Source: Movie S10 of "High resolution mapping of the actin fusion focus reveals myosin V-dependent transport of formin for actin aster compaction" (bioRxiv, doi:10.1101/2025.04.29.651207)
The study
The authors map proteins at the site where mating Schizosaccharomyces pombe cells fuse, and study how the formin Fus1, which assembles actin filaments, and the myosin V motor Myo52 relate to each other.

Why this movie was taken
Fus1 is normally made only during mating. Here vegetative (non-mating) cells express a chimera, Fus1ΔIDR-FUS LC-27R-sfGFP, in which the disordered region of Fus1 is replaced by a FUS variant that forms solid aggregates. It forms small foci that can be followed outside mating. Myo52 is tagged with mScarlet-I. No drug treatment is mentioned. The movie gives further examples of one kind of behaviour. Layout: four columns, apparently four separate examples; rows from top are merge, green and magenta. Colours are not labelled; green is presumably the Fus1 chimera and magenta Myo52 (overlap white). Images every 600 ms, playback sped up 7.2-fold; shorter examples freeze on their last frame. No clock is printed. Scale bar 2 µm.

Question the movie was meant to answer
How do the Fus1 chimera and Myo52 signals behave over time, relative to each other and to other foci in the cell?

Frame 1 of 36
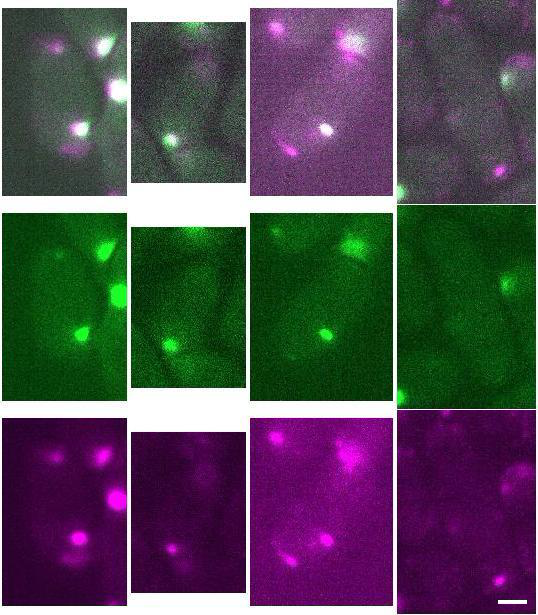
Each vegetative fission yeast cell here carries a formin it would normally make only for mating. Formins assemble actin filaments while holding their fast-growing barbed ends, and myosin V walks toward barbed ends. In a mating cell, Fus1 therefore builds an actin aster on which Myo52 delivers secretory vesicles to the fusion site. In ordinary growing cells, Myo52 instead travels on cables made mainly by the formin For3, toward the growing tips or the division site. The chimera's FUS segment, in place of Fus1's own disordered region, self-associates and clusters the formin into foci. The movie asks whether such a cluster collects Myo52, and whether the linked foci move, meet or merge.

At the start, the chimera is already condensed into compact foci, and in the first three examples Myo52 is concentrated on them, as expected if they hold barbed ends; actin itself is unlabelled. In the first cell Myo52 sits about 0.2 µm to one side of the chimera, but foci in its neighbour are shifted the same way, so this is probably channel alignment rather than structure. Other foci are rich in Myo52 and poor in chimera: one near the far end of the first cell and an elongated one near the bright focus in the third, both with a faint chimera signal. They are therefore probably small formin clusters loaded with motor. In the fourth example, a Myo52 spot near one cell end has barely detectable chimera, and a fainter Myo52 patch lies about 5 µm away, mid-cell. The obvious chimera focus there lies beyond the cell boundary, probably in a neighbour. One frame cannot show whether any focus is moving.

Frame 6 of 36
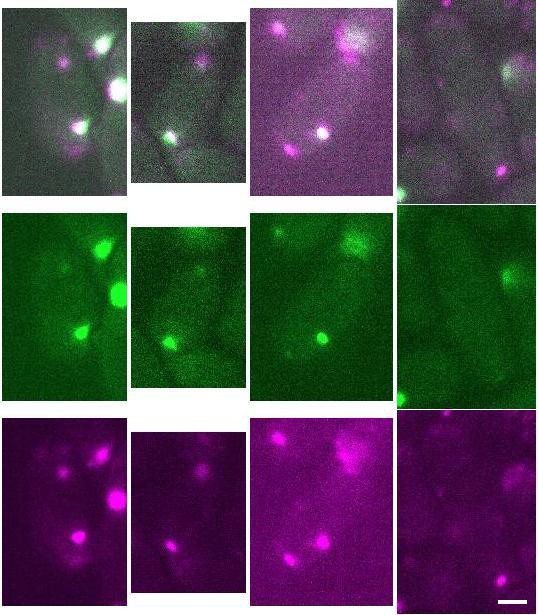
A small focus carrying much Myo52 and a trace of chimera is drawn toward a larger chimera focus in the first cell. It moves about 1.2 µm in 3 s, slowly at first and then faster, while the large focus barely moves, and the gap shrinks from 5.8 to 4.6 µm. Its faint chimera signal travels with it, so a formin-bearing cluster is moving, not motor alone.

In the third cell it is the bright chimera focus that shifts, by about 0.4 µm toward its Myo52-rich partner, narrowing the gap from 3.0 to 2.6 µm. In the second, a Myo52 haze sharpens into a spot with faint chimera, more likely by entering the focal plane than by assembling, and no approach has begun. In the fourth, the Myo52 spot near the cell end now shows a weak but clear chimera signal, and the fainter mid-cell Myo52 patch stays almost 5 µm away.

One explanation is that Myo52 on one focus walks along filaments whose barbed ends are held by formins on the other, pulling them together. Without labelled actin, this remains a guess.

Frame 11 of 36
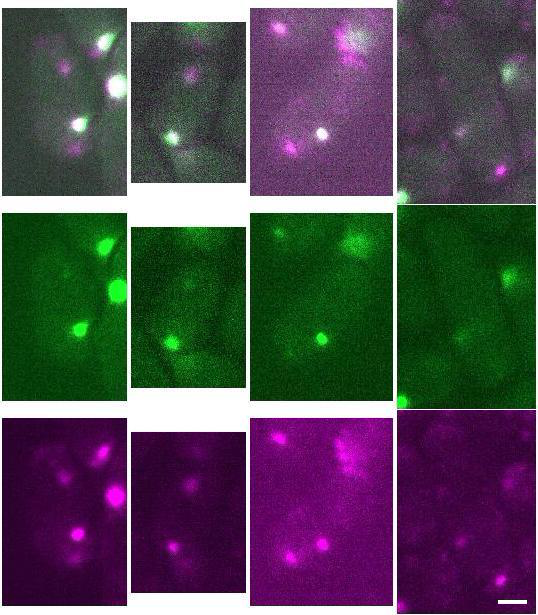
In the second cell, the Myo52 spot is now being carried toward the bright chimera focus. It covers about 1.3 µm in 3 s, advancing in nearly every exposure while the bright focus barely shifts. Its faint chimera signal goes with it, so a small formin-bearing cluster is probably travelling, not just motor molecules. Such persistent movement favours transport over diffusion, probably with Myo52 pulling along filaments anchored at the larger focus.

Approach is not equally strong everywhere. The first cell's spot slows to roughly 0.4 µm, and the third pair stays about 2.5 µm apart, perhaps because a filament link is missing or slack.

In the fourth example, the faint mid-cell Myo52 patch sharpens and gains a chimera signal, probably by rising into focus, which shows that it too is a formin-bearing focus. It also begins to travel, closing on the Myo52 spot near the cell end by about 0.8 µm, nearly all of it in the second half of the interval.

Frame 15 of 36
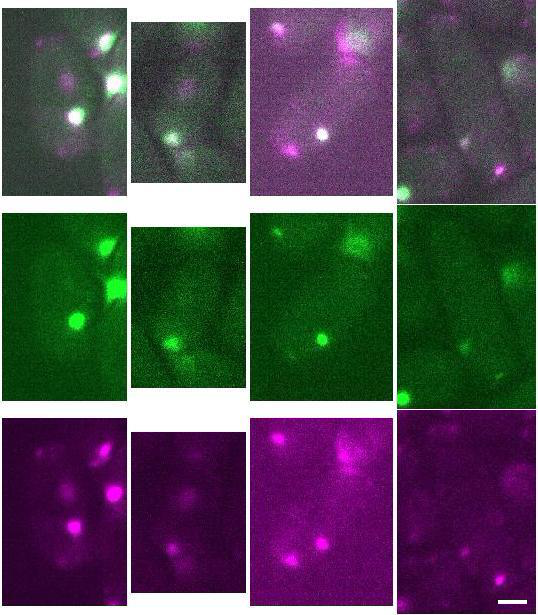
Foci are now drawing together in three of the four examples, and in the first cell both partners move. There the Myo52-rich spot advances about 1 µm and the large chimera focus about 0.6 µm toward it, closing the gap from about 4 to 2.5 µm in 2.4 s, fastest in the last exposure. This mutual approach suggests tension between the two foci, as if Myo52 on one reels in filaments whose barbed ends are held by formins on the other; drag and anchoring would decide which moves more. The closing speed, about 0.6 µm/s, lies below the roughly 1.2 µm/s reported for Myo52 cargo in growing fission yeast (PMC3386988), so the motor is fast enough.

The second cell's spot travels about 0.7 µm toward its stationary partner. Both foci dim and blur together midway, which points to a focus change rather than to loss of protein from the spot. In the fourth, the mid-cell focus approaches by about 0.8 µm, mostly early, then slows. Its Myo52-bright partner, until now weak in chimera, shows a clearer chimera dot, so both partners carry formin. The third pair stays apart, so proximity alone does not ensure approach.

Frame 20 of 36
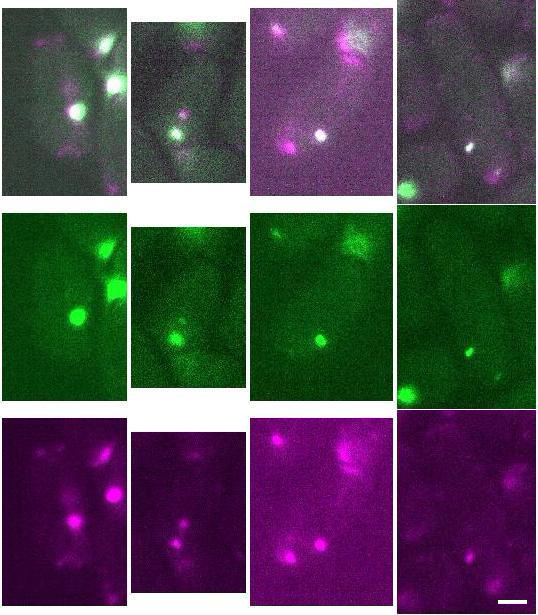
Tension between paired foci now appears to act on both partners in the second cell. The Myo52-rich spot travels about 2 µm toward the chimera-rich focus in 3 s, at a fairly even pace although it is blurred at first. The larger focus, almost stationary until now, shifts about 0.5 µm to meet it late in the interval, and the gap shrinks from roughly 3.9 to 1.5 µm. The spot's faint chimera reappears as its Myo52 sharpens, so its earlier fading was probably focus loss rather than disassembly. Movement by both partners fits Myo52 pulling on filaments held by formin at the opposite focus, although an outside pull is not excluded.

In the first cell, the large focus moves about 0.4 µm toward its dimmed, blurred partner, with no merger yet. In the fourth, the mid-cell focus sharpens and brightens for both proteins, probably by coming into focus, and the pair closes only modestly. Its partner changes differently: Myo52 spreads from a tight spot into a cloud with nearly the same total signal, while the chimera dot stays small and equally bright. Defocus alone should have blurred both, so Myo52 may be loosening from that formin cluster. The third pair remains about 2.4 µm apart.

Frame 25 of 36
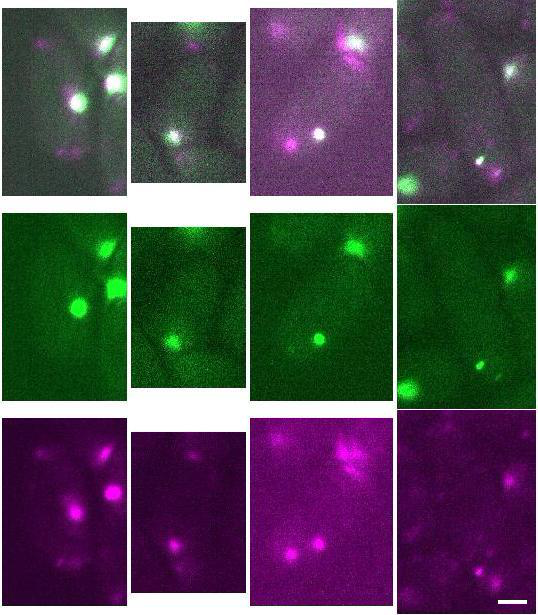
Paired foci are now joining. In the second cell, the Myo52-rich spot covers its last 1.4 µm in about 1.2 s and reaches the chimera-rich focus. From then on, both proteins occupy a single spot for the remaining 1.8 s, so this is more than a brief crossing. Light microscopy cannot tell whether the clusters truly fused or are only docked, and solid-like FUS aggregates might stick without mixing.

In the first cell, the large focus advances about 0.6 µm and its Myo52 becomes continuous with the blurred partner's, leaving a small shoulder on that side; they have probably met, perhaps at different depths.

The fourth cell reverses the second's pattern: the compact chimera-bright focus travels about 1.2 µm toward its nearly stationary, chimera-poor partner, halving the gap to about 1.4 µm. More chimera therefore does not make a focus the fixed one; drag or anchoring may decide, if Myo52 is pulling. The third pair closes only slightly, to about 2 µm.

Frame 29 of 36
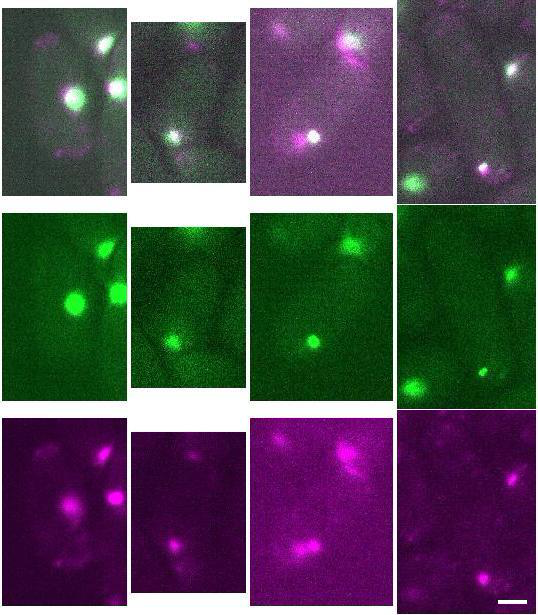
The last separated pair is now closing, so every example shows approach between foci carrying formin and motor. In the third cell, the gap shrinks slowly from about 2.1 to 1.9 µm, then to roughly 1 µm within two exposures, leaving the Myo52 signals touching. The Myo52-rich spot does most of the moving, and the chimera focus shifts about 0.4 µm toward it. This late acceleration after a long wait fits a filament link being captured or tightened before Myo52 reels it in, though that is a guess.

In the fourth cell, motor and formin part company. Within about 2 s, Myo52 around the chimera-poor partner falls by more than half and Myo52 on the brighter focus roughly doubles, while the total around the pair hardly changes. The partner's chimera dot stays compact and still lies about 1.4 µm away. Most of the motor has therefore probably moved across ahead of the formin cluster, as if released to walk filaments that end at the brighter focus. Loss of focus alone would not leave the partner's chimera sharp.

The first cell's large focus now carries one broad Myo52 signal, consistent with joining, but its chimera broadens too, so focus loss contributes. The second example is frozen on its last image.

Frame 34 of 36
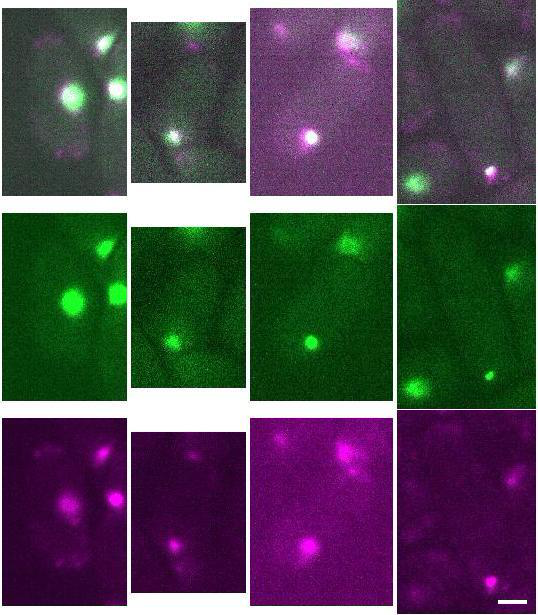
Joining now completes in the third and fourth cells, and in the fourth the chimera itself shows it. There, the partner's faint chimera dot, already stripped of most of its Myo52, sits about 1.4 µm from the brighter focus, draws in over roughly 2 s, touches it, and then cannot be separated from it. The brighter focus also moves about 0.5 µm toward the partner. So the motor pool gathered first and the formin cluster followed about 2 to 3 s later. One reading is that Myo52 now concentrated on the brighter focus reels in filaments held by formin on the smaller one, so a cluster need not keep much Myo52 of its own to be drawn in.

In the third cell, the two Myo52 spots become one within a single exposure and stay together for the remaining 2.4 s. A Myo52-rich fringe persists beside the chimera, so the partners may be docked rather than fully mixed, as solid-like aggregates could be. In the first cell, both signals of the large focus keep broadening while Myo52 dims, more probably from focus loss than from any new event, and the second remains frozen.

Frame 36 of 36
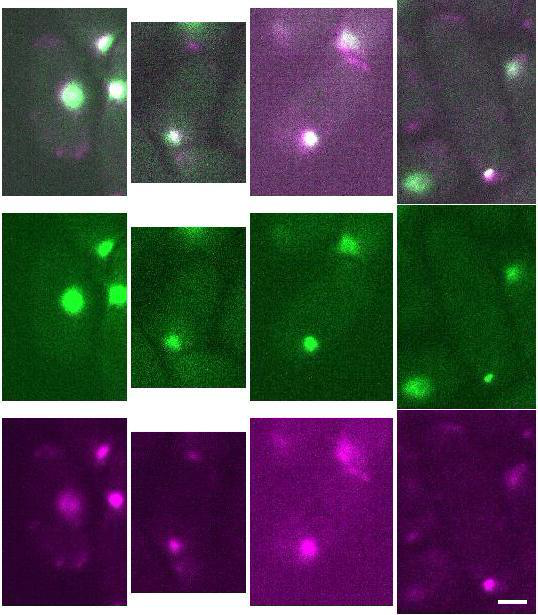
The joined foci hold together over the last 1.2 s, with no separation, so the encounters in the third and fourth cells look like lasting contact rather than crossing paths. In the third, the Myo52 signal loses its tail and rounds up around the chimera, as if the partner is settling closer, though a small depth change could do the same. In the fourth, chimera and Myo52 drift together by only about 0.2 µm, and Myo52 still extends to one side of a slightly elongated chimera spot. This fits two docked clusters that have not fully mixed. The first cell's Myo52 loses its small shoulder but stays broad, and the second is frozen.

Across the four examples, small foci carrying formin and motor approach in bursts and then stay together. The simplest reading is that Myo52 on each focus pulls on filaments held by formin on the other. Testing this would need labelled actin or cells lacking Myo52.

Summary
The Fus1 chimera clusters into foci through its FUS segment. As a formin it should hold actin barbed ends there, the ends toward which Myo52 walks. Foci also carried Myo52, and paired foci drew together. By 6 s, partners were approaching in the first, second and fourth cells, often in bursts, and by 11.4 s both partners had moved in the first and second. The second pair joined at about 12.6 to 13.2 s and stayed together until that example freezes after 14.4 s. The first pair probably met by about 14.4 s, though blur leaves this uncertain. The third pair narrowed slowly from about 3 to 1.9 µm until about 15.6 s, then joined near 17.4 s. In the fourth, most Myo52 gathered on the brighter focus at about 15 to 16 s, and the partner's chimera joined it at about 19 s. The third and fourth pairs stayed together until 21 s. The simplest model is that Myo52 on one focus pulls on filaments held by formin on the other. Actin is unlabelled, so the link is inferred, and docking cannot be told from true fusion.

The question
Partly answered. The chimera and Myo52 usually travel together as foci, approach other foci carrying both proteins, and end as one spot (second cell, frames 20–25; third, 29–36; fourth, 20–34). Either the chimera-rich or chimera-poor partner can move more. The fourth cell is the best evidence that formin clusters themselves meet, because a faint second chimera signal is seen joining; it also shows that motor and formin can separate, since Myo52 arrived first. In the first, contact is probable but blurred; in the third, the partner's chimera is faint, though visible from the start. The movie does not show that Myo52 or actin causes the approach, and these selected examples cannot show how often foci join. In earlier work, depolymerizing actin displaced Myo52 from Fus1 foci in vegetative cells (PMC9671092), which supports an actin-based link.

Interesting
1. In the fourth cell, Myo52 leaves the chimera-poor partner and the brighter focus roughly doubles its Myo52 about 2 to 3 s before the partner's chimera joins. The motor may let go of one formin cluster and run on along filaments from another. Fairly sure of the order, since total Myo52 is conserved and the partner's chimera stays compact; unsure of the route. Test by photoconverting Myo52 on one focus while imaging actin.

2. Approach is uneven: the third pair closes only about 1 µm in its first 15.6 s, then about 1.5 µm in 1.8 s, within the 1.2 µm/s reported for Myo52 cargo (PMC3386988). Filament capture may be the slow step. Sure of the change in pace, unsure of the cause, since depth is unseen. Test with fast volumetric imaging of actin and a slower Myo52 motor mutant.

3. In the first cell, a Myo52 haze, probably at the cell tip, persists while the large focus moves about 2.5 µm away from it. The ordinary tip pool may coexist with foci without capturing them. Fairly sure of the movement, less of the tip identity. Test with a tip marker and For3 deletion.

